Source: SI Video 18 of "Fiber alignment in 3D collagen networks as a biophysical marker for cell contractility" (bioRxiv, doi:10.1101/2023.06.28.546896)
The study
The authors embed cells in 3D fibre gels, image the fibres around them, and test whether local fibre orientation and fibre density can be used as a proxy for the traction forces of the cells.

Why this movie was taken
It is a time-lapse of a primary human hepatic stellate cell in a 1.0 mg/ml collagen type I gel, to follow the cell and its surrounding matrix during culture. No drug treatment is mentioned. The cell is shown in blue and collagen in brown (yellow where brighter). The same cell is shown in another video, where collagen is imaged by second harmonic generation (no label) and the cell by calcein fluorescence; this is presumably also true here. Each frame is a maximum intensity projection of an image stack, so depth is lost. Single panel. Frames are about 30 min apart, starting after 7 h in collagen; the printed clock (h:min:s) runs from 7:00:00 to 17:02:40. Scale bar 100 µm.

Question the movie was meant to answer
What happens over time, if anything, to the cell and to the arrangement and brightness of the collagen around it?

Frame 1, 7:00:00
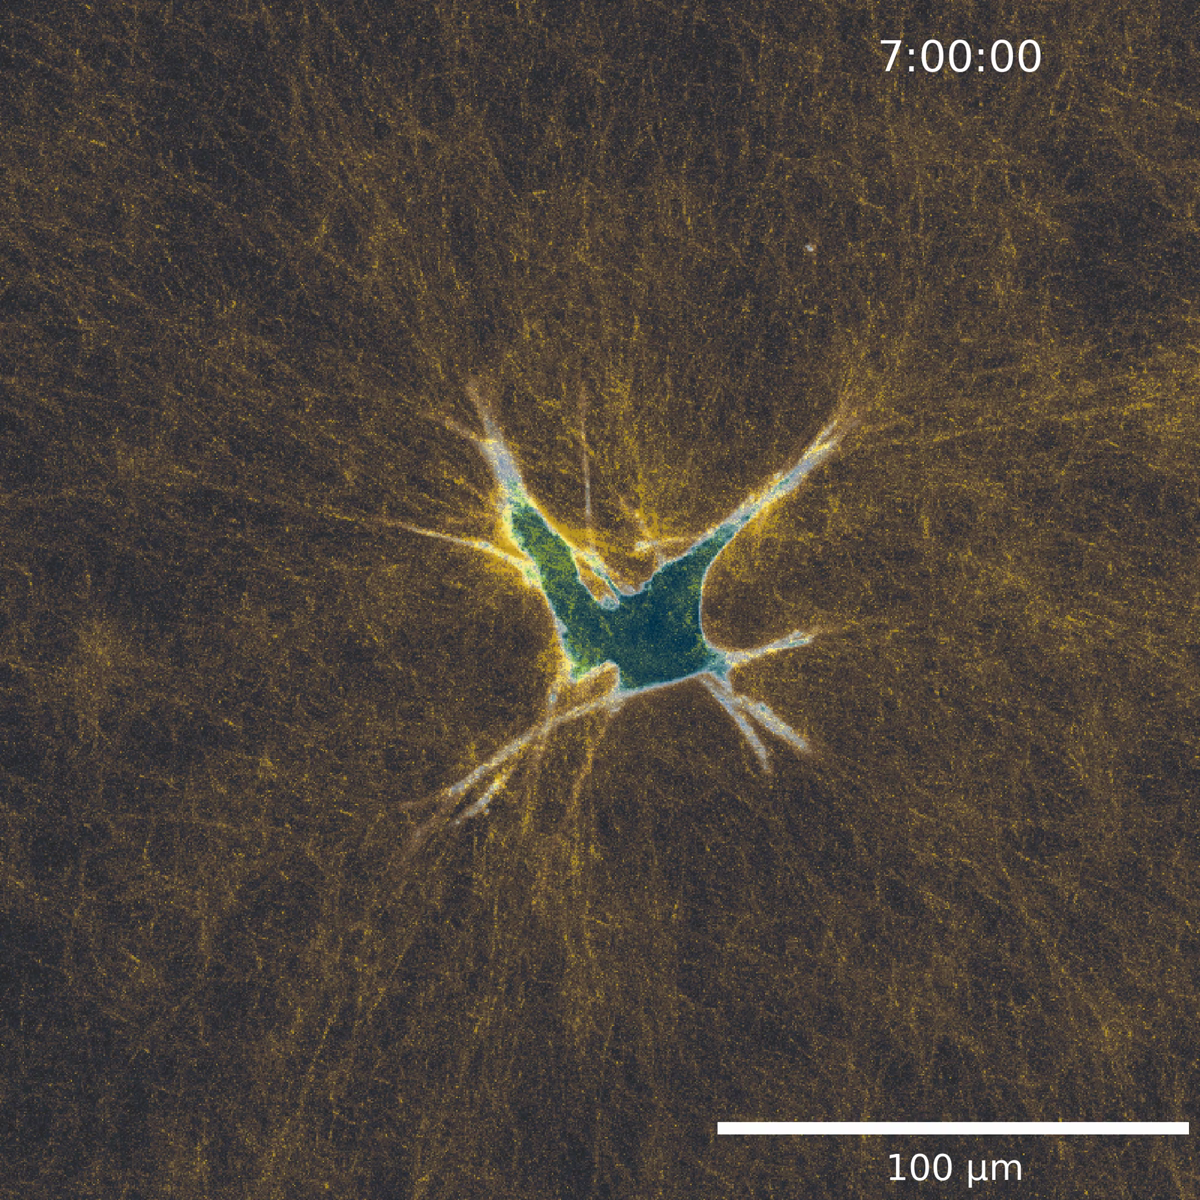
A hepatic stellate cell is the liver's main source of myofibroblasts: once activated, it contracts and builds scar matrix. In a collagen I gel such a cell typically extends protrusions, grips fibrils through integrins such as α1β1 and α2β1, and pulls on them with actomyosin. Because fibrils stiffen under tension and buckle under compression, pulling should turn them toward the cell and draw them in, and these tracks can carry force far beyond the cell. The experiment asks whether fibre orientation and density around the cell can therefore report its traction; force itself is not measured here.

After 7 h in collagen, this cell has already spread and become polarised into several arms, two of them thick and others thin and forked, with concave edges between them that suggest a body under tension between anchor points. Collagen signal is strongest along one thick arm and in the cleft between the two thick arms, and fibres fan outward from the arm tips and flanks, while distant matrix looks dimmer and less ordered. Most likely the cell has already pulled fibrils in and aligned them, although newly secreted collagen could add a little. The undeformed gel was not filmed, so later frames can show only further change.

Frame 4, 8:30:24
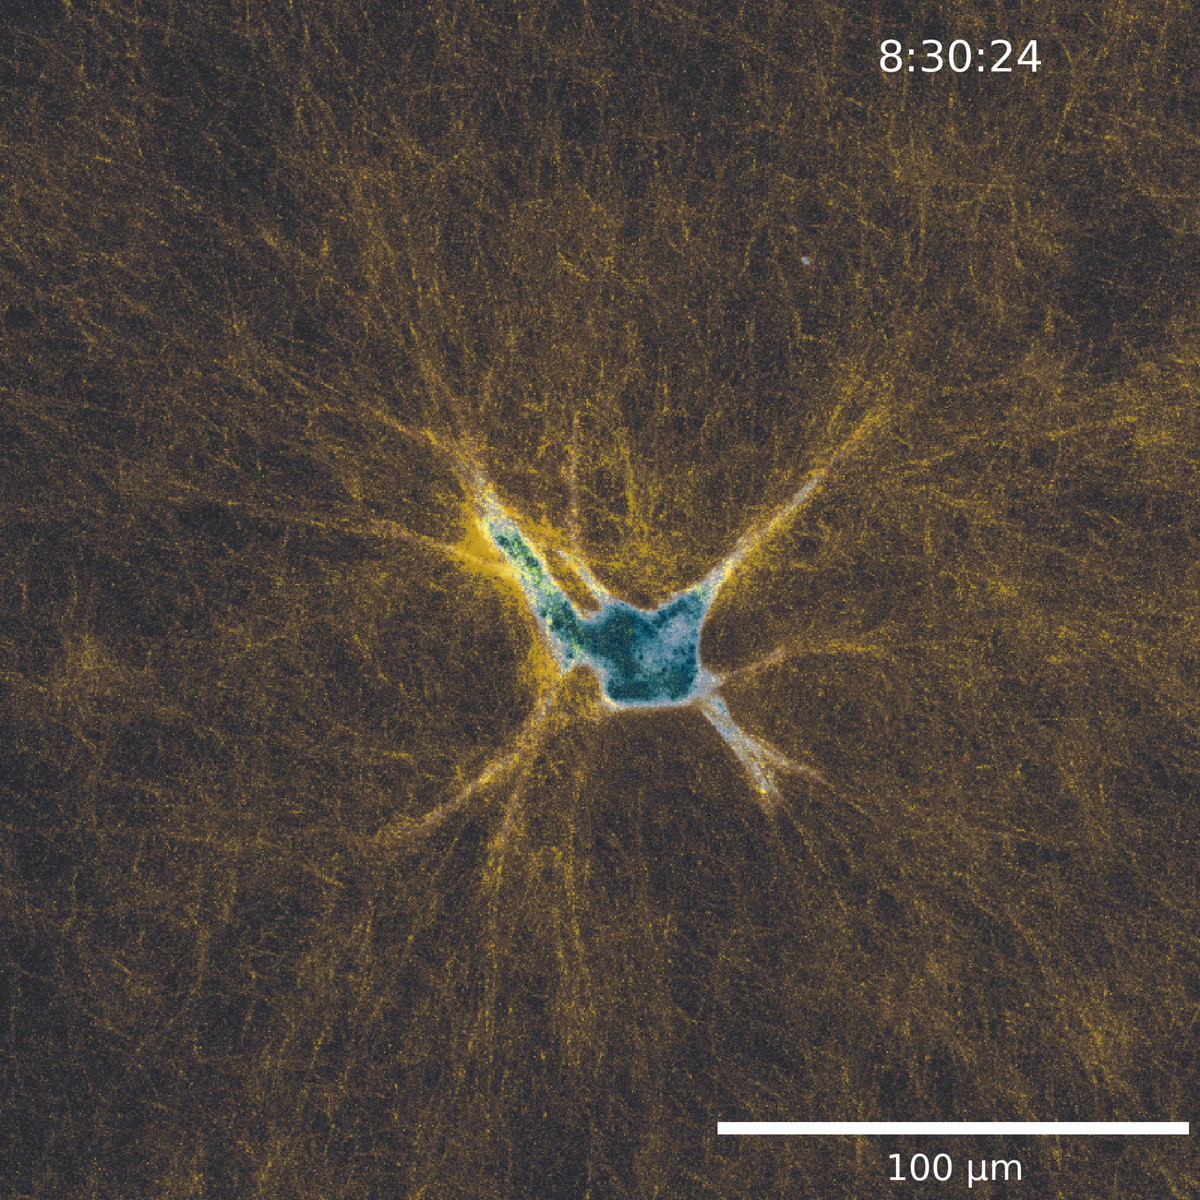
The stellate cell is withdrawing its arms and gathering collagen against itself, probably by actomyosin contraction outpacing protrusion. Over 90 min both thick arms narrow and the body becomes more compact. Calcein fades from the lower-left arm and the short side arm, yet collagen strands still mark their former paths. Fibrils drawn into line evidently stay bundled after the cytoplasm thins or leaves, perhaps held by entanglement and fibre merging, as in gels where bundles made by breast cancer cells partly survive loss of traction [PMC5635002]. Local alignment may therefore partly record past pulling.

Collagen builds into a denser patch beside the upper-left arm, where a thin branch joined it, as that arm shortens. This fits reeling-in of fibrils better than new secretion, which would be expected to be slower. Distant matrix says little about pull yet: cell and gel shift together by about 3 µm, and a bright speck about 100 µm away simply rides along, so its approach is not evidence of long-range traction. Calcein has also become patchy in the body, so dye loss may exaggerate the retraction of the thinnest arms.

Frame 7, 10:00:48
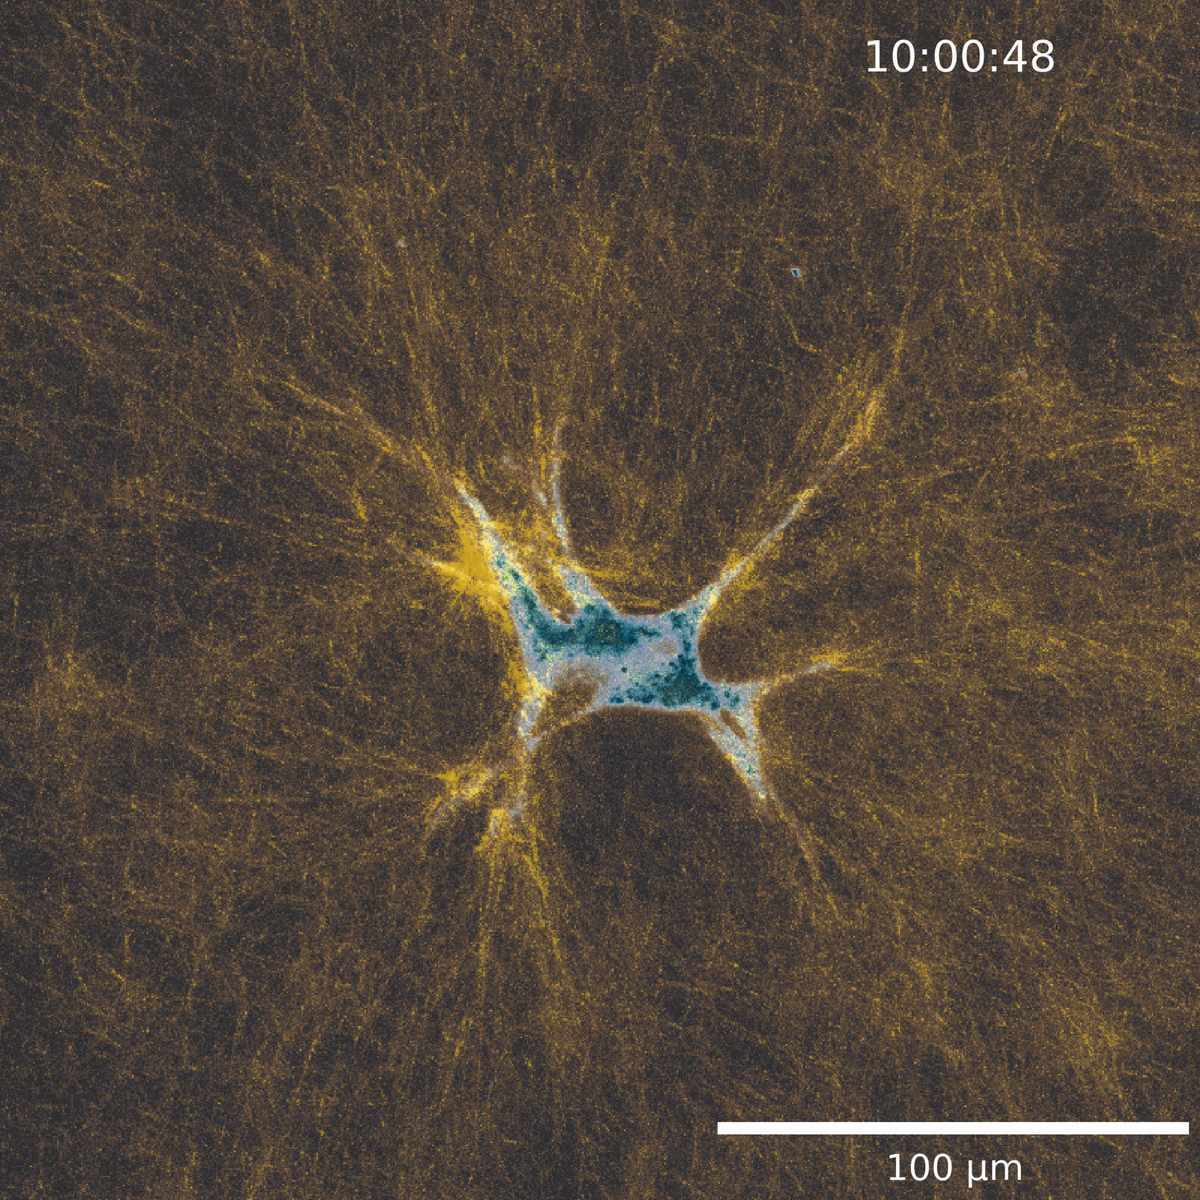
The stellate cell has switched from net withdrawal to renewed probing, so the earlier retraction was only one phase of a protrude-and-pull cycle. On the lower left, a calcein-filled process re-extends steadily toward the collagen strands left there, and another fills a strand above the body. Both follow existing bundles, consistent with contact guidance: aligned collagen probably offers stiff, ligand-rich tracks for integrin adhesion and actin-driven extension.

As the lower-left process advances, the strands ahead of it shorten into two dense tufts with fibres fanning out beyond them, suggesting that it grips the fibrils and reels them in. The patch beside the upper-left arm stays dense, as if already compacted. Between the upper arms, fibres now run along the cell edge, so orientation there is not simply radial. Collagen also clears from the matrix under the concave lower edge, where its signal drops to about a third of the distant level, probably as fibrils are drawn toward the tips.

Pull now reaches the far matrix. Beyond a shared shift of about 3 µm, which carries the distant speck too, the matrix on the upper-arm side and on the lower-arm side comes about 2.5 µm closer together, with almost no change along the other axis. This fits traction along the axis of the arms, although depth is lost in projection.

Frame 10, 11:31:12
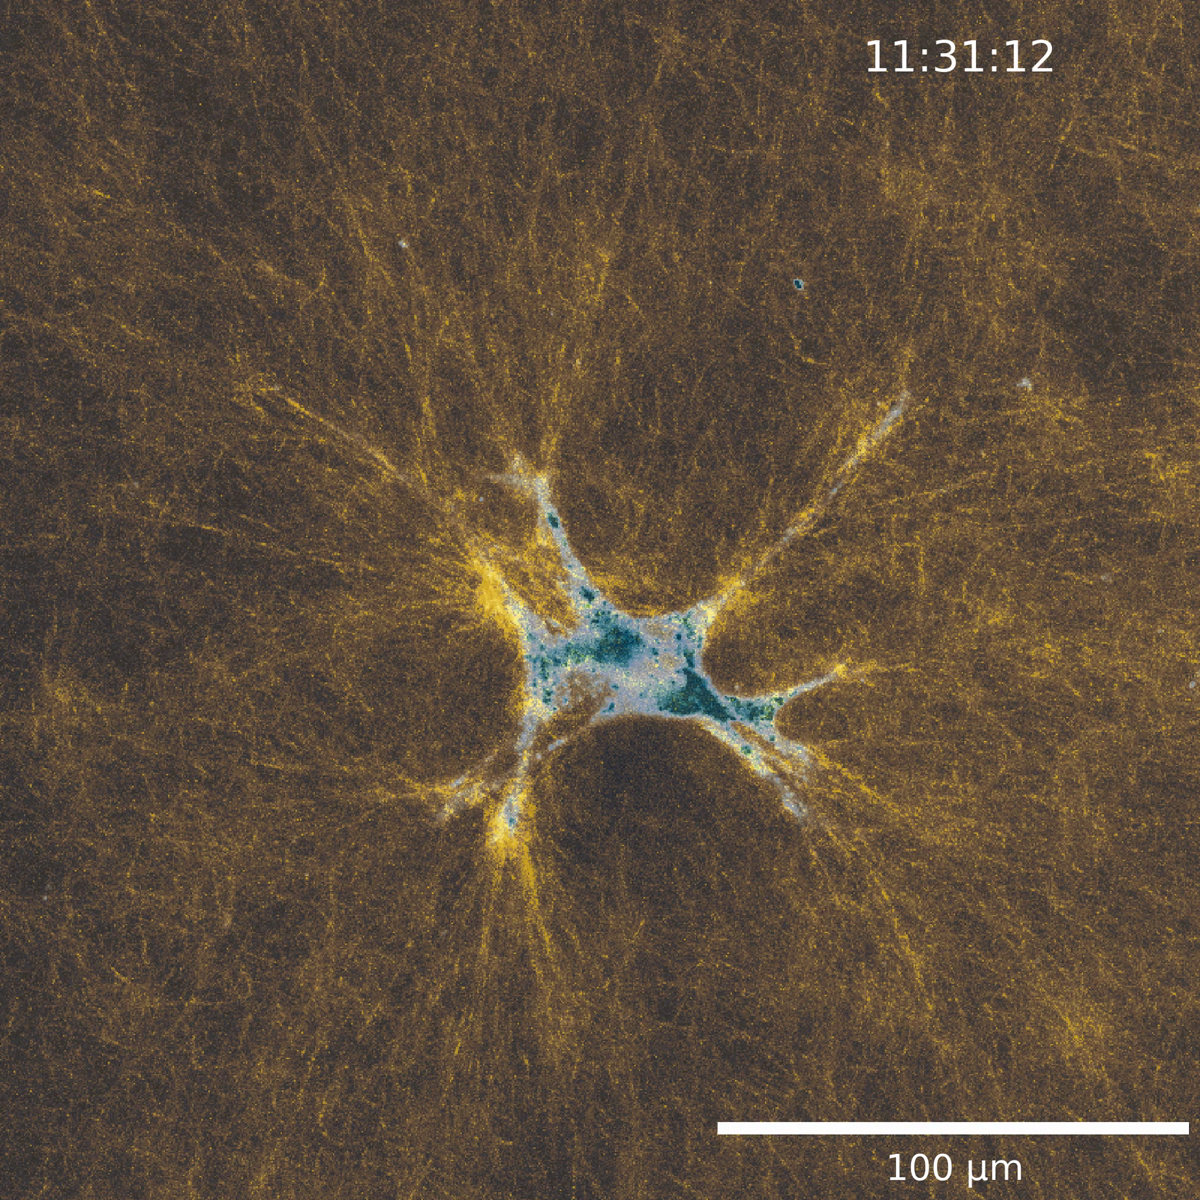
The stellate cell is now changing which arms it uses, withdrawing one anchor while building up others. The upper-left arm retracts, and the dense collagen patch beside it moves about 6 µm toward the body, roughly 5 µm more than the shared shift of the field. The patch was therefore not simply parked there, and probably still adheres to the cell. A straight bundle persists where the tip had been, again outlasting cytoplasm.

Meanwhile the neighbouring thin process thickens steadily into a main arm with a forked tip, probably as adhesions mature and cytoplasm flows in. Calcein advances nearly 30 µm along the upper-right bundle even as its shaft stays thin, while the lower-right arm splits and creeps outward. Brighter calcein display may exaggerate the faint tips. At the lower left, calcein enters a compact collagen tuft with fibres fanning beyond it, suggesting continued gripping.

Far matrix keeps converging: the upper-arm and lower-arm sides come another 2.5 µm closer, most clearly below and to the right, beyond the dividing lower-right arm. The two specks above and to the right move about 2.5 µm only because their surrounding matrix does. Swapping anchors therefore has not stopped the cell's overall pull.

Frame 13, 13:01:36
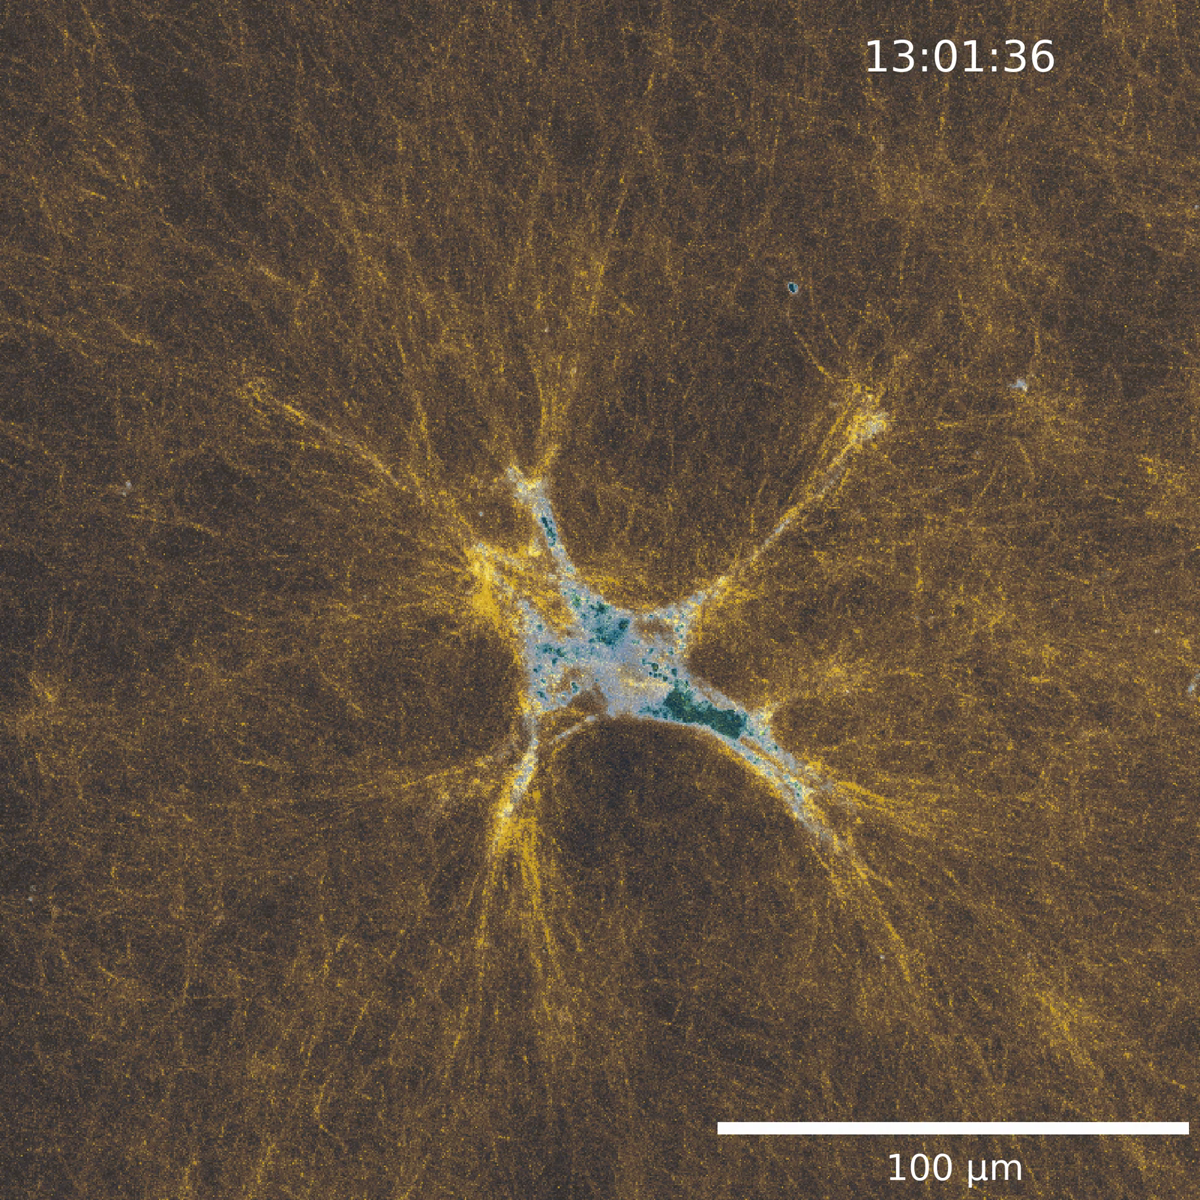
The stellate cell is concentrating its cytoplasm in the lower-right arm and giving up weaker anchors. The slender right-hand process stays extended at first, thins, and is a stub by 13:01, while the two lower-right prongs draw together into one thick arm whose tip advances roughly 10 µm. The calcein-dense part of the body shifts toward that arm, perhaps through contraction-driven flow. Fibres ahead of it now form a stronger fan, as expected if traction is being redirected there.

The upper-right arm shows the pulling phase: its tip backs up about 9 µm and collagen gathers there into a knot with fibres splaying beyond it, so the tip probably stayed attached and hauled fibrils in. The lower-left tuft is also drawn about 2 µm toward the body as it stretches out, so that hold still pulls.

Where the right process left, its bundle disperses into a diffuse haze, and the upper-left patch loosens slightly. Some alignment therefore looks elastic and reversible, qualifying the earlier emphasis on persistent tracks. Far matrix above and below the cell still converges, but by only about 1.3 µm, roughly half the previous rate, so net pull is probably levelling off as anchors are exchanged.

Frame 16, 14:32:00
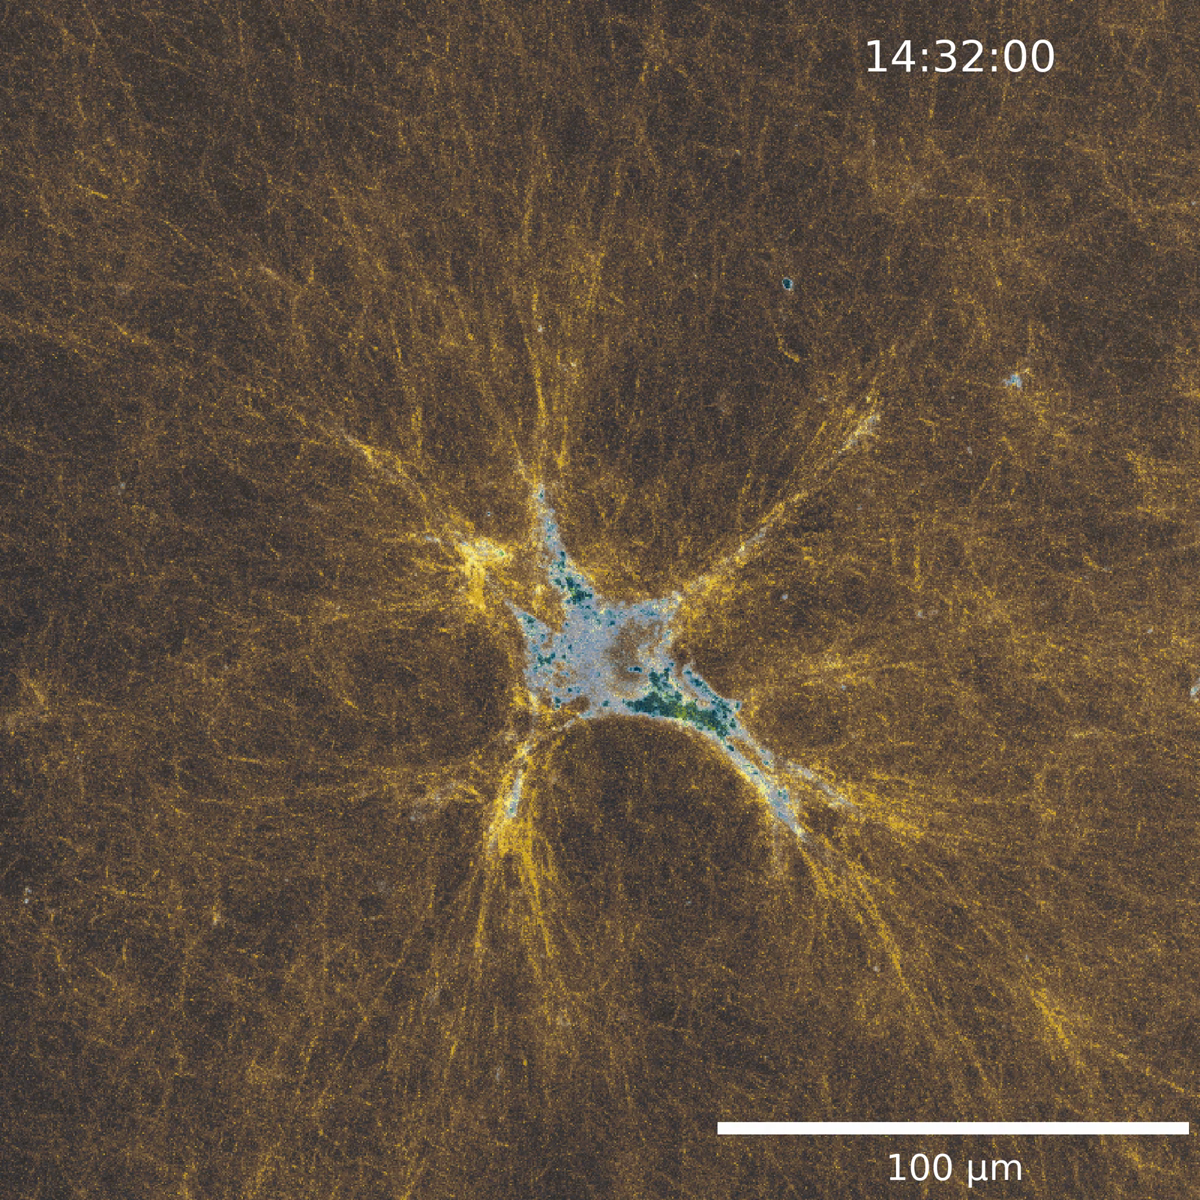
The stellate cell partly eases its pull, and the matrix gives back some of its deformation. For the first time the matrix above and below the cell moves apart, by about 2 µm beyond the shared shift, and collagen begins to reappear under the concave lower edge. This resembles elastic recoil as net contraction falls. Fibres ahead of the lower-right arm stay in a strong fan, so the release is incomplete or the fan is partly set.

The main lower-right prong creeps outward at first, then its tip retreats about 8 µm in the last half hour, while a second prong separates from it. Calcein-dense cytoplasm shifts back toward the body. The base of the upper-right arm draws inward by about 8 µm, its shaft blurs and the knot at its tip loosens, yet a faint strand still joins them, so the grip weakens without clearly letting go. By contrast, the upper-left patch condenses into a star with radiating strands, perhaps gripped by a thin process that calcein barely reveals. The lower-left tuft stays tight although the neck feeding it fades, so it may be held by a very fine tether or by bundled fibrils.

From about 14:01 a calcein-poor hollow, nearly 10 µm wide, opens in the body. It could be a vacuole, thinned cytoplasm or uneven dye loss.

